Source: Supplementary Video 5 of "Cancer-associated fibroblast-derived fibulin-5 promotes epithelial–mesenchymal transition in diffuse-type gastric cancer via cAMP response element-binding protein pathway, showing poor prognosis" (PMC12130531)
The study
The authors culture human diffuse-type gastric cancer cell lines alone or with fibroblasts grown from patients' normal stomach tissue (NAFs) or tumours (CAFs), and test what fibroblast-derived fibulin-5 does to the cancer cells.

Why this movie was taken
It is one of five live-cell conditions: MKN-45 cancer cells alone, with NAFs, with CAFs, with control-siRNA CAFs, and with CAFs treated with siRNA against FBLN5 (this one). MKN-45 cells stably express GFP, which was used to visualise migratory cells; isolated fibroblasts are described as spindle-shaped. Single panel, grey transmitted-light-type image, 20x objective, Operetta CLS system. Coloured cell overlays and lines are drawn on the image; they look like software segmentation and tracks, but the available text does not explain the colours. The methods give one image every 30 min for 96 h at a 5:1 ratio; the file has 31 frames, so the interval per frame is uncertain. No clock or scale bar.

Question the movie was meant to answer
How do MKN-45 cells move over time when cultured with FBLN5-silenced CAFs, compared with the other culture conditions?

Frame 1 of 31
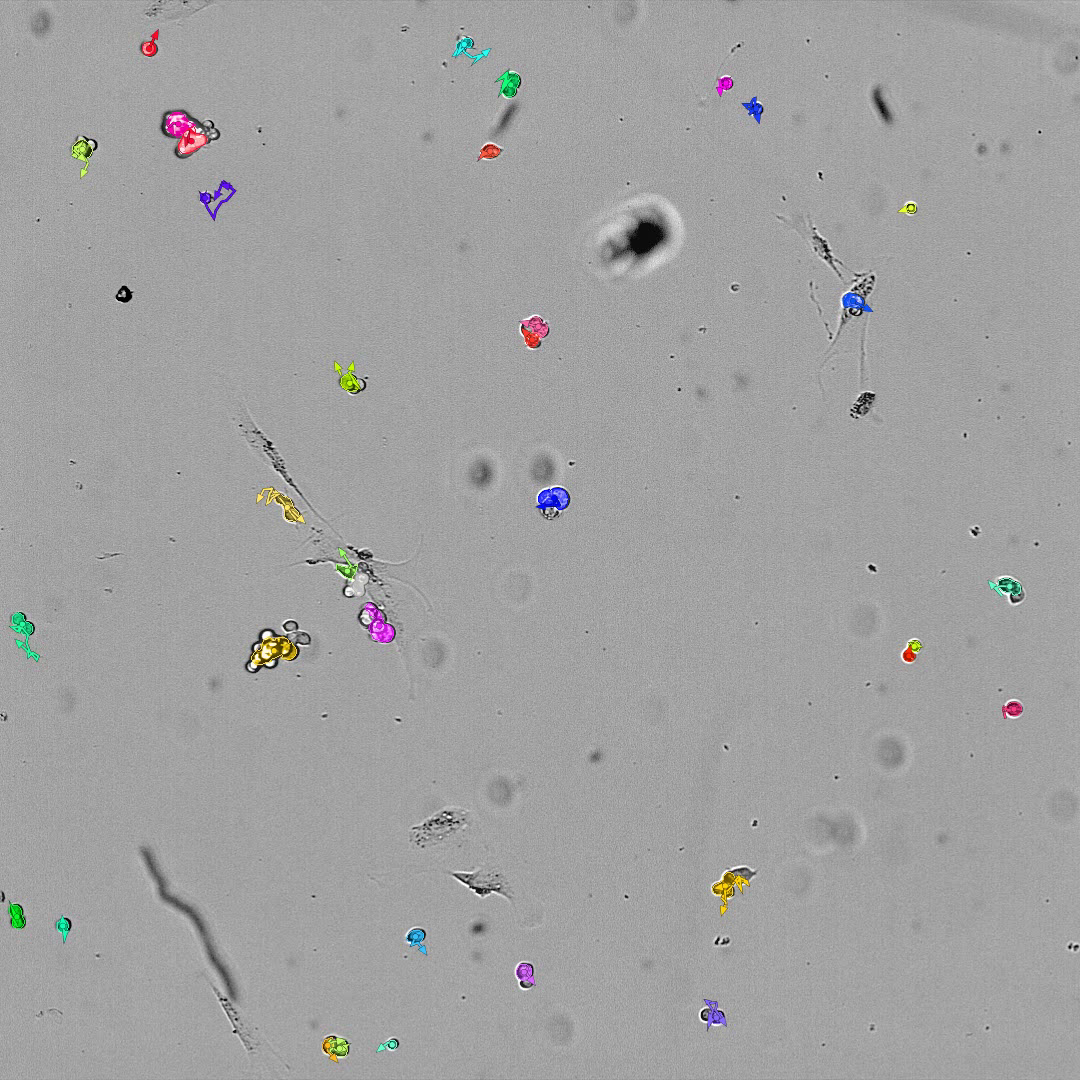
Two cell types share this dish: MKN-45 gastric cancer cells and tumour-derived fibroblasts (CAFs) treated with siRNA against FBLN5. Fibroblasts normally secrete and remodel matrix, giving neighbouring cells adhesive footholds and soluble signals. In other work, fibulin-5 helps assemble elastic fibres and binds integrins through an RGD motif, so it could influence how cancer cells grip and move. Silencing should lower the CAFs' supply without necessarily abolishing it, and the experiment asks how the cancer cells move when it is reduced.

For now, the culture is sparse. The MKN-45 cells, presumably the small bodies carrying overlays, are mostly rounded, single or in small clumps, as expected of weakly spread, loosely adherent cells. A few are elongated, perhaps already spreading. The CAFs are attached and polarised, with granular spindle-shaped bodies and long thin processes, so knockdown has not visibly stopped them spreading. Most cancer cells lie away from any fibroblast, where CAF influence would have to arrive through secreted factors; a few sit on or beside CAFs, where direct contact or locally deposited matrix could also act.

Lines already leave many cancer cells, so they probably come from tracking across the recording; one frame cannot show movement or a knockdown effect.

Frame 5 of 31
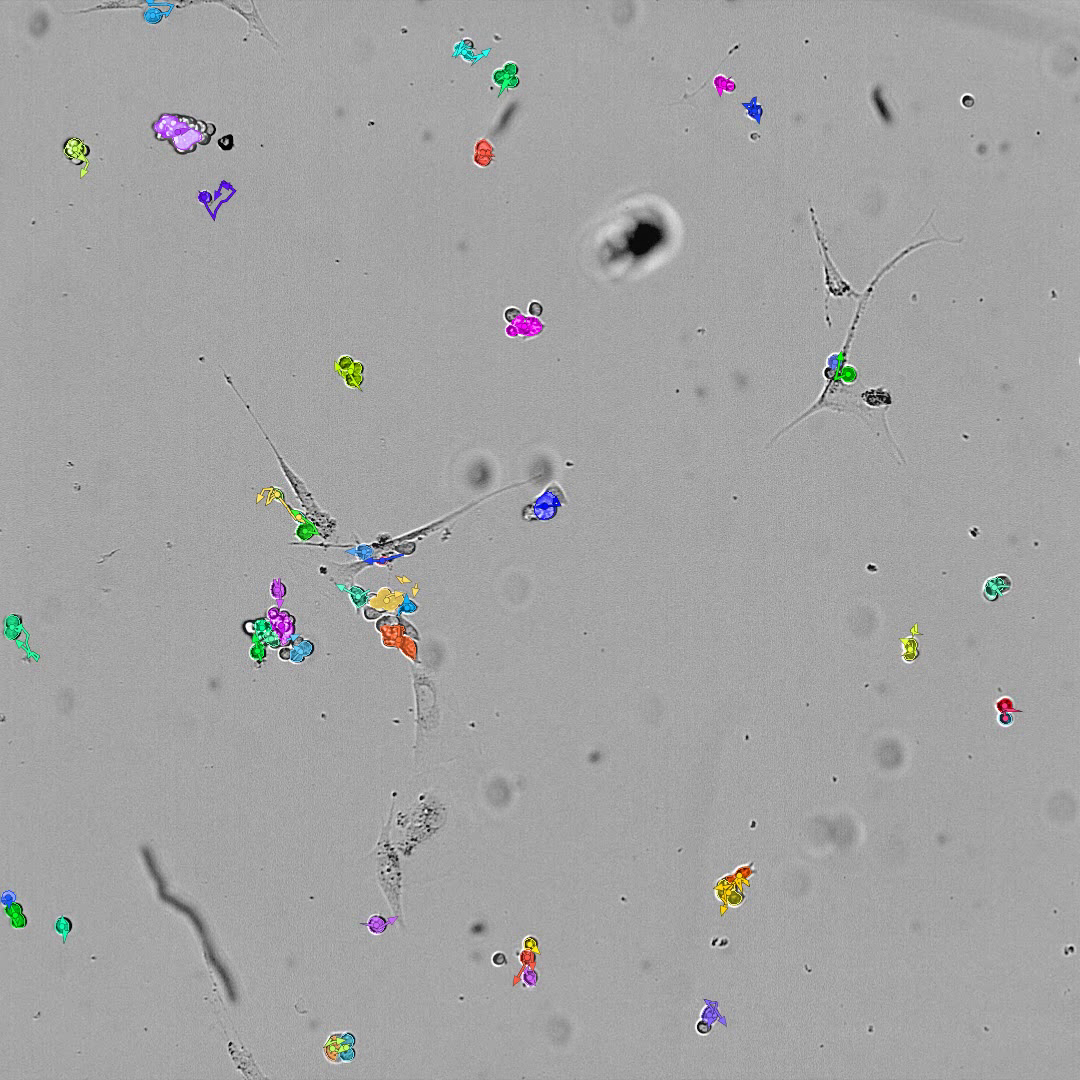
The CAFs are doing most of the travelling, while most MKN-45 cells stay near where they started. The fibroblasts retract and re-extend processes and change neighbours: one in the lower group briefly reaches a cancer-cell pair and withdraws, and the central CAF later sends a long process to a previously isolated clump. Such cycles imply working adhesion and actomyosin contractility despite FBLN5 silencing.

Several cancer-cell groups away from CAFs gain rounded members yet stay compact, probably by division with daughters remaining attached, although overlapping cells coming into view could add to the count. Cancer cells beside CAFs rearrange more: those on the right-hand CAF shift along it as it reshapes, and could be crawling or being carried. A few in the central group look elongated. Contact may therefore matter locally, but without the control-siRNA condition none of this can be assigned to fibulin-5 loss.

Overlays change identity on the same clumps, so a new label need not mean a new or arriving cell.

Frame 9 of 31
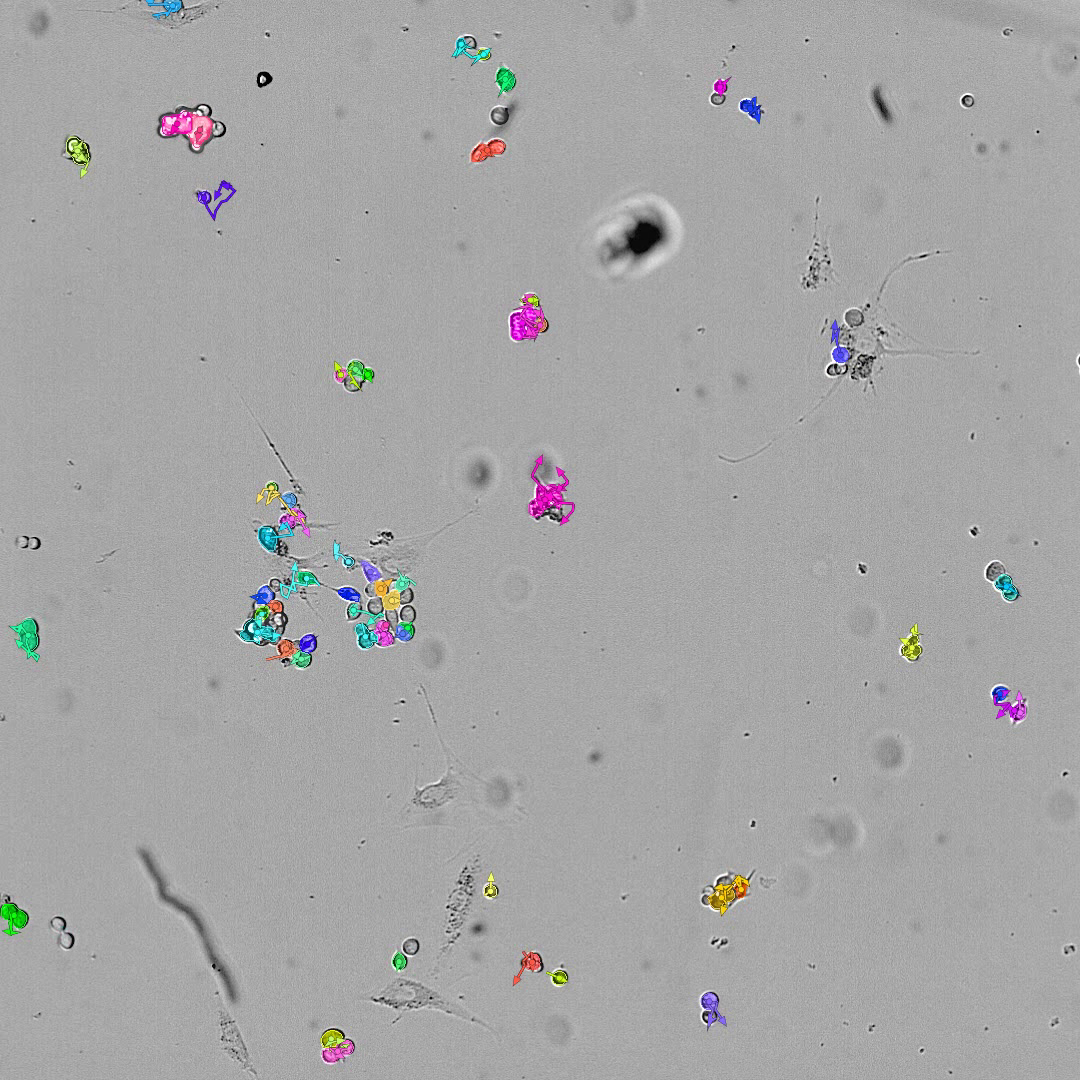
The CAFs keep breaking and remaking contacts, and cancer cells beside them are the ones that disperse most. Below the central group, a CAF leaves the cancer cells it touched and travels away trailing a thin tail, as when adhesion and contraction pull the body ahead of a slowly releasing rear. The central CAF holds its long process to the isolated clump through frame 8, then spreads into a broad, thin sheet as the process thins and falls short. One cell of that clump tapers beside the process tip at frame 7, but the clump hardly moves, so the contact may have coaxed local spreading without towing or dispersing the cells.

Between the two central cancer clusters, single MKN-45 cells now lie spread or tapered, and the right cluster loosens. They could be crawling on CAF surfaces or matrix, or be pushed by the moving fibroblasts. Most isolated clumps stay compact and local, but near the bottom one sheds a rounded cell at frame 8 with no CAF visibly touching it, so cells can also let go of their neighbours without contact. One solitary cell at the lower left becomes a touching pair between frames 8 and 9, which supports division as one source of growing numbers.

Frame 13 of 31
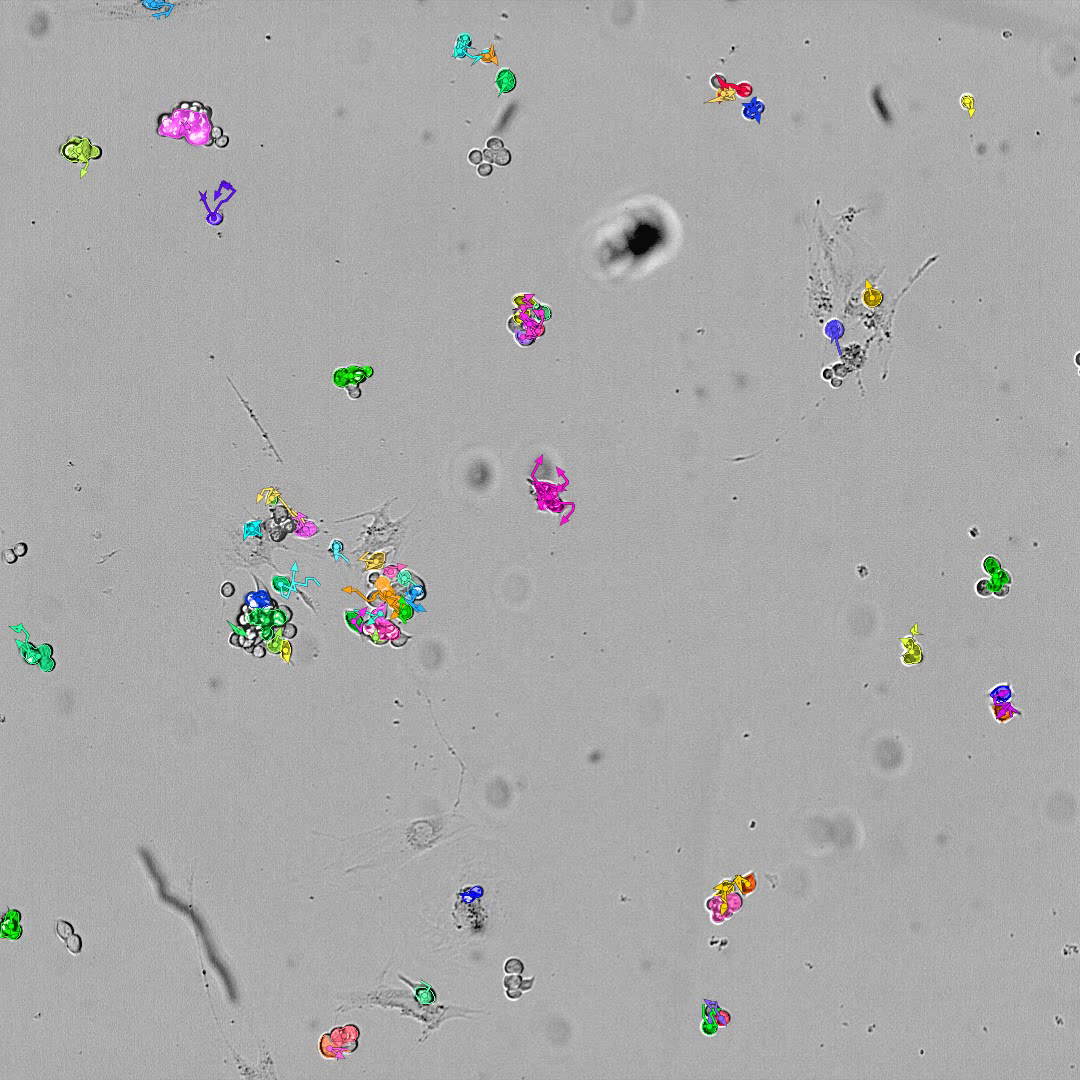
The MKN-45 cells beside CAFs are gathering again, so the loosening noted earlier was partly temporary. In the central group a tapered single cell merges with the right cluster by frame 10, and the left cluster tightens into a dense mound, though one rounded cell sits apart at its edge by frame 13 and a few singles remain between. Cell-cell adhesion could be winning over weak attachment to substrate or CAFs, or CAF traction could be pushing the cells together.

Near the bottom, the cell shed at frame 8 appears to rejoin its clump by frame 10, making a set of about four that keeps rearranging, with one member briefly tapered at frame 11. Letting go is therefore reversible, and a clump's size changes through exchange of cells as well as probable division.

The CAFs keep remodelling. The right-hand one loses its long processes and spreads beside its neighbour, while cancer cells on it shift along. The departing CAF's body flattens and moves on, but its tail tip stays anchored and the tail stretches and kinks, indicating slow rear release. A granular CAF below it shortens into a compact body with cancer cells touching it; this could be retraction, rounding before division or early death.

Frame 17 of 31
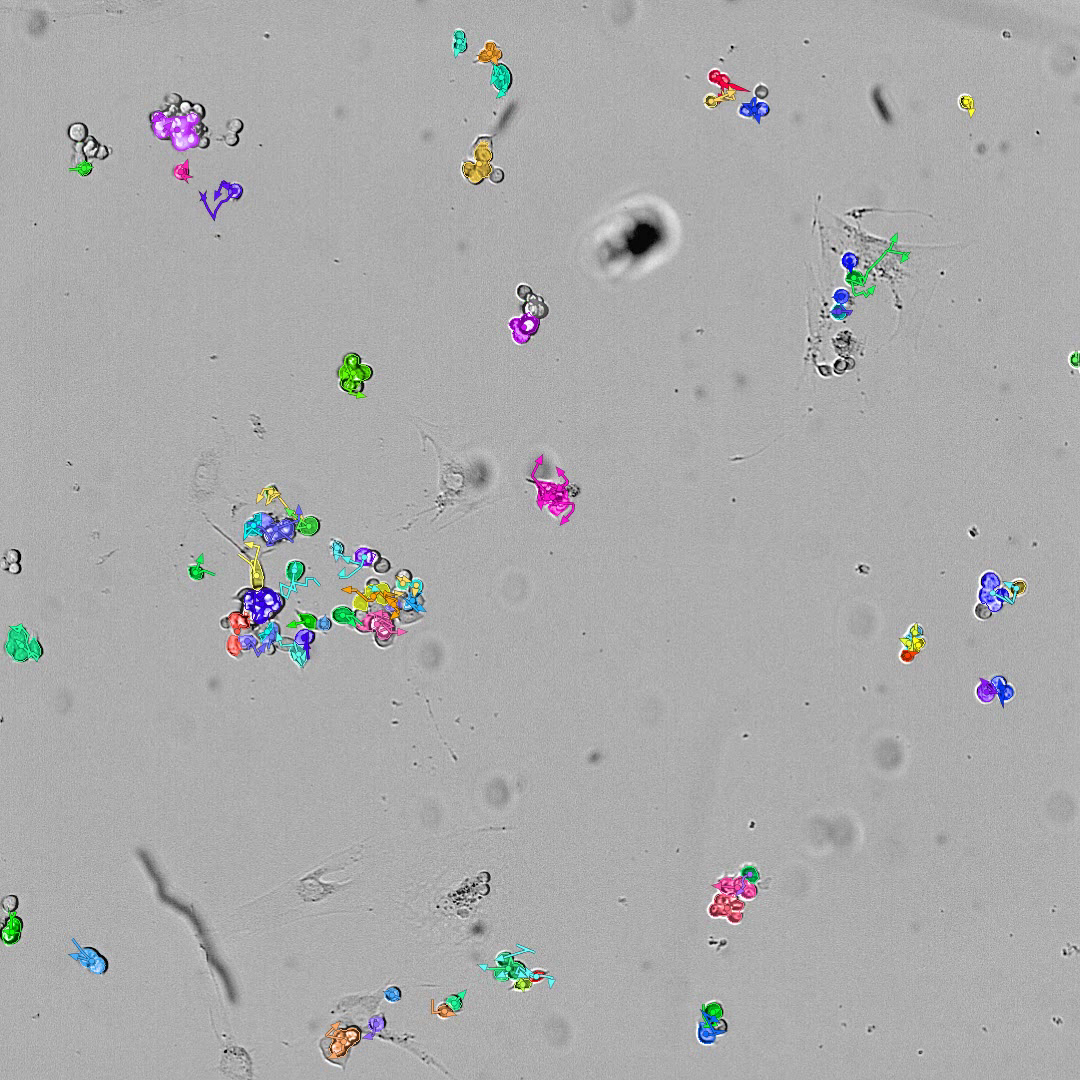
The CAFs are leaving the cancer cells they touched, and MKN-45 cells loosen both beside CAFs and away from them. Two fibroblasts pull out of the central group between frames 14 and 17, one trailing a thin process and the other elongating and then spreading near the isolated clump. The left mound loses its compact edge, and single cells now partly bridge the two clusters. The frame 13 gathering was therefore reversible, perhaps because departing CAFs tug on cells or free space to move.

Contact is not required, however: the large upper-left clump and its small neighbour also open up, and a solitary rounded cell shifts steadily, by crawling or drifting while weakly attached.

On the right-hand CAF, two conspicuous cells become a row of four, probably by division. The lowest CAF moves onto a clump while leaving some former companions behind.

The compact granular CAF is still bunched at frame 14 but has partly re-elongated by frame 15, with small cells riding at one end, favouring reversible retraction over death. The earlier departing CAF's tail breaks into remnants, consistent with rear release.

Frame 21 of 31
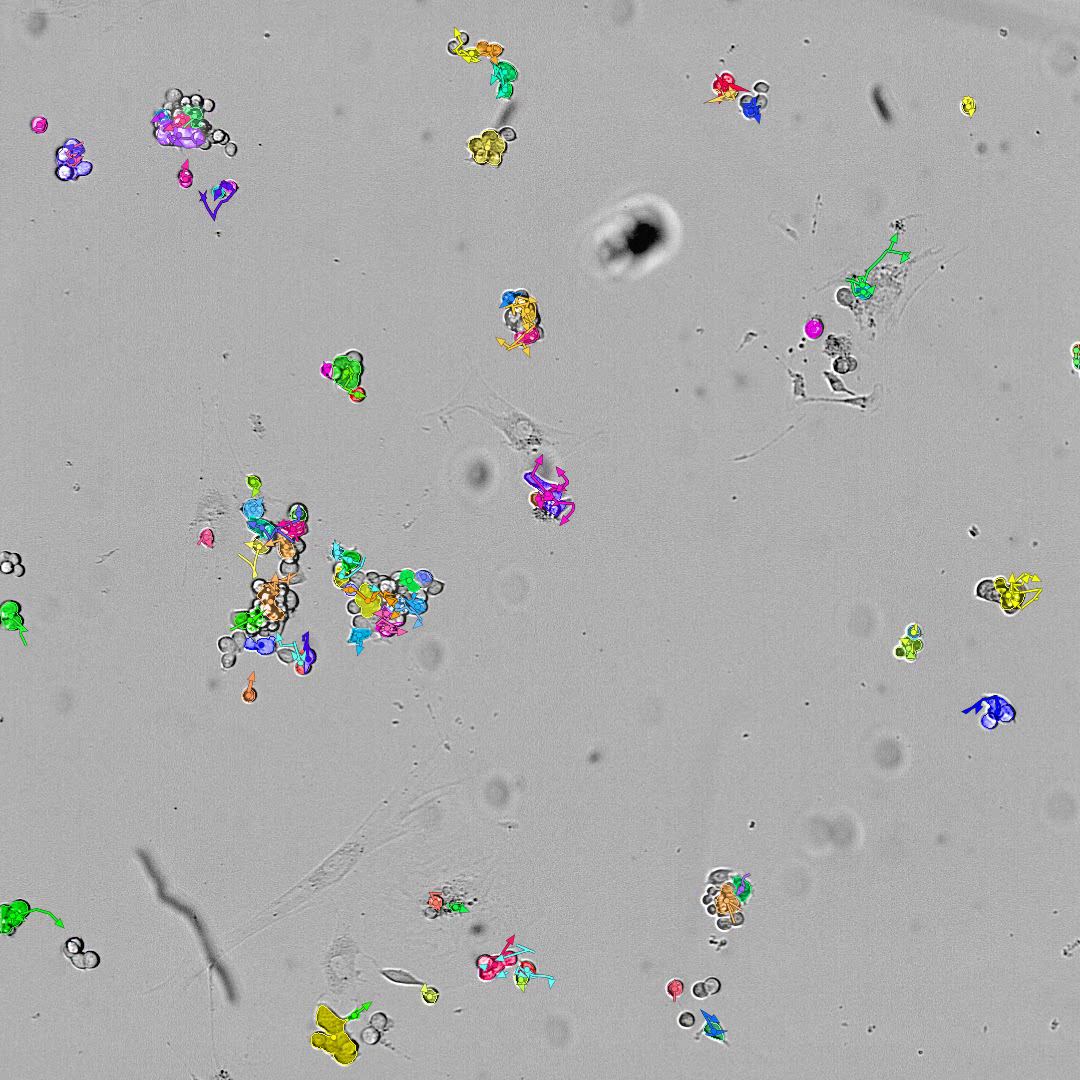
The MKN-45 cells now sort two ways: the central group consolidates while several isolated clumps shed cells. The left mound and the small cluster above it join into one column, and the right cluster gains cells, but the singles bridging the two are gone, leaving an open gap. They probably rejoined one side or the other, as if cell-cell adhesion outweighs weak attachment to the substrate. At least one cell does separate below the left cluster.

Near the bottom right, a clump with no visible CAF beside it breaks from frame 18 into scattered rounded cells, and the small upper-left clump releases one. This strengthens the view that contact is unnecessary, although weakly attached cells could be drifting.

The CAFs stay mobile. The central one reaches the isolated clump, where a cell on the facing edge is rounded at frame 20 and elongated at frame 21, as if gripping the CAF, its matrix or the nearby substrate. The lowest CAF leaves its clump behind. The right-hand CAF pulls back, and its row of four splits into two pairs: one stays with it, while the other is left off its edge with its two cells probably overlapping by frame 21. Near the bottom, one of two rounded cells appears to become a spindle by frame 20, possibly a cancer cell spreading.

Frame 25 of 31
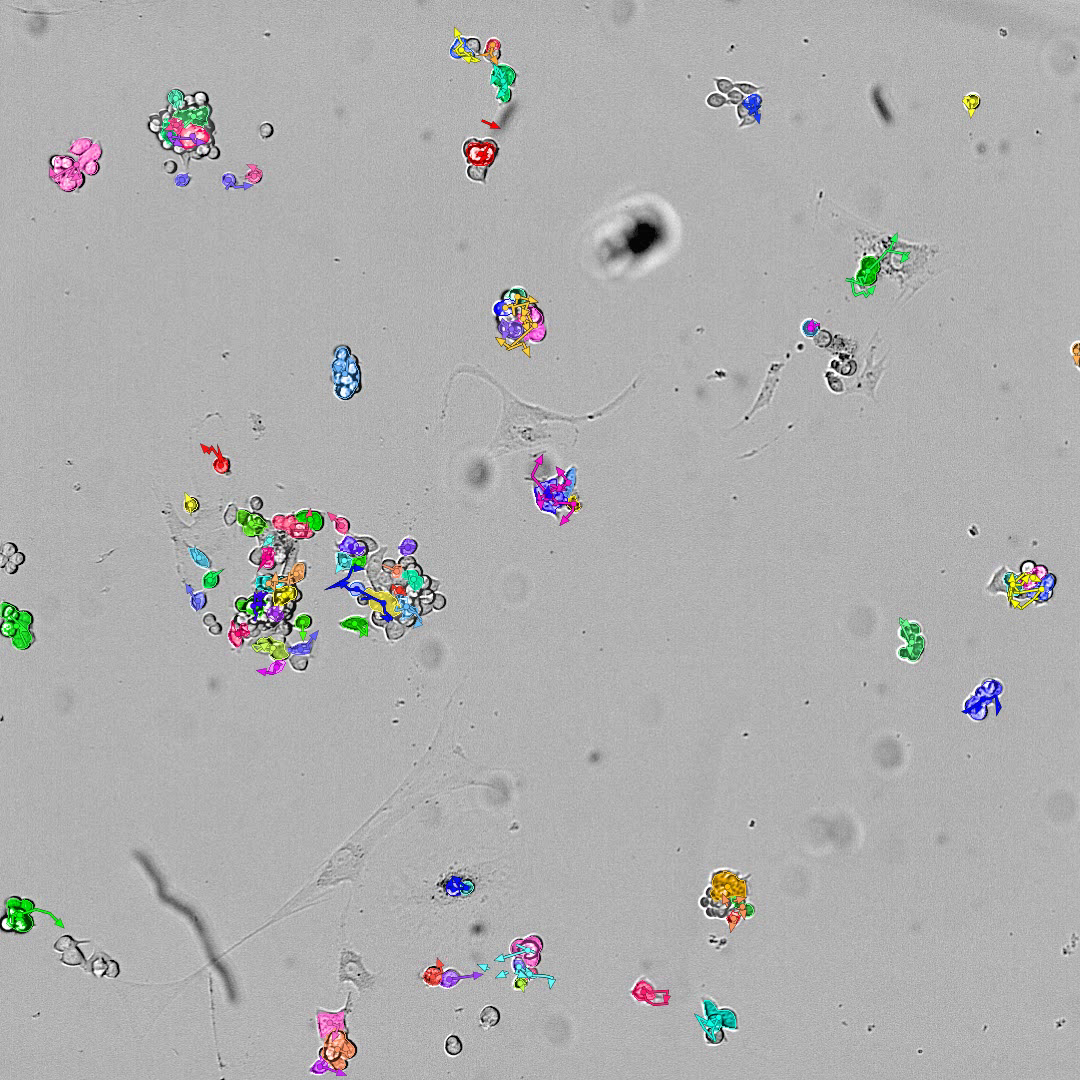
The MKN-45 cells in the central group reverse their consolidation. The left column parts by frame 22, and the upper cluster flattens from frame 23. Cells also loosen from the outer flank of the lower left cluster at frames 23-24, and by frame 25 rounded and tapered singles lie there in a loose arc, while other cells begin to relink the column. Faint thin processes near the arc suggest a CAF spreading among or beneath them, so the cells may be crawling on it or being pulled as it stretches. The right cluster also flattens, with pointed cells at its edge.

Away from CAFs, cohesion mostly wins: the upper-left single joins its neighbouring clump, the scattered lower-right cells regroup into two small sets, and two isolated clumps tighten. One cell does separate from the large upper-left clump. These opposite outcomes favour local CAF influence on spreading, without showing a fibulin-5 effect.

The central CAF extends two long, curved processes. The clump beside it stays in place, but its edge cells switch between rounded and tapered, including on the CAF-facing side, so proximity may allow brief spreading without making cells leave. The bottom spindle is gone by frame 22, with rounded cells nearby, so it probably rounded up again, perhaps to divide.

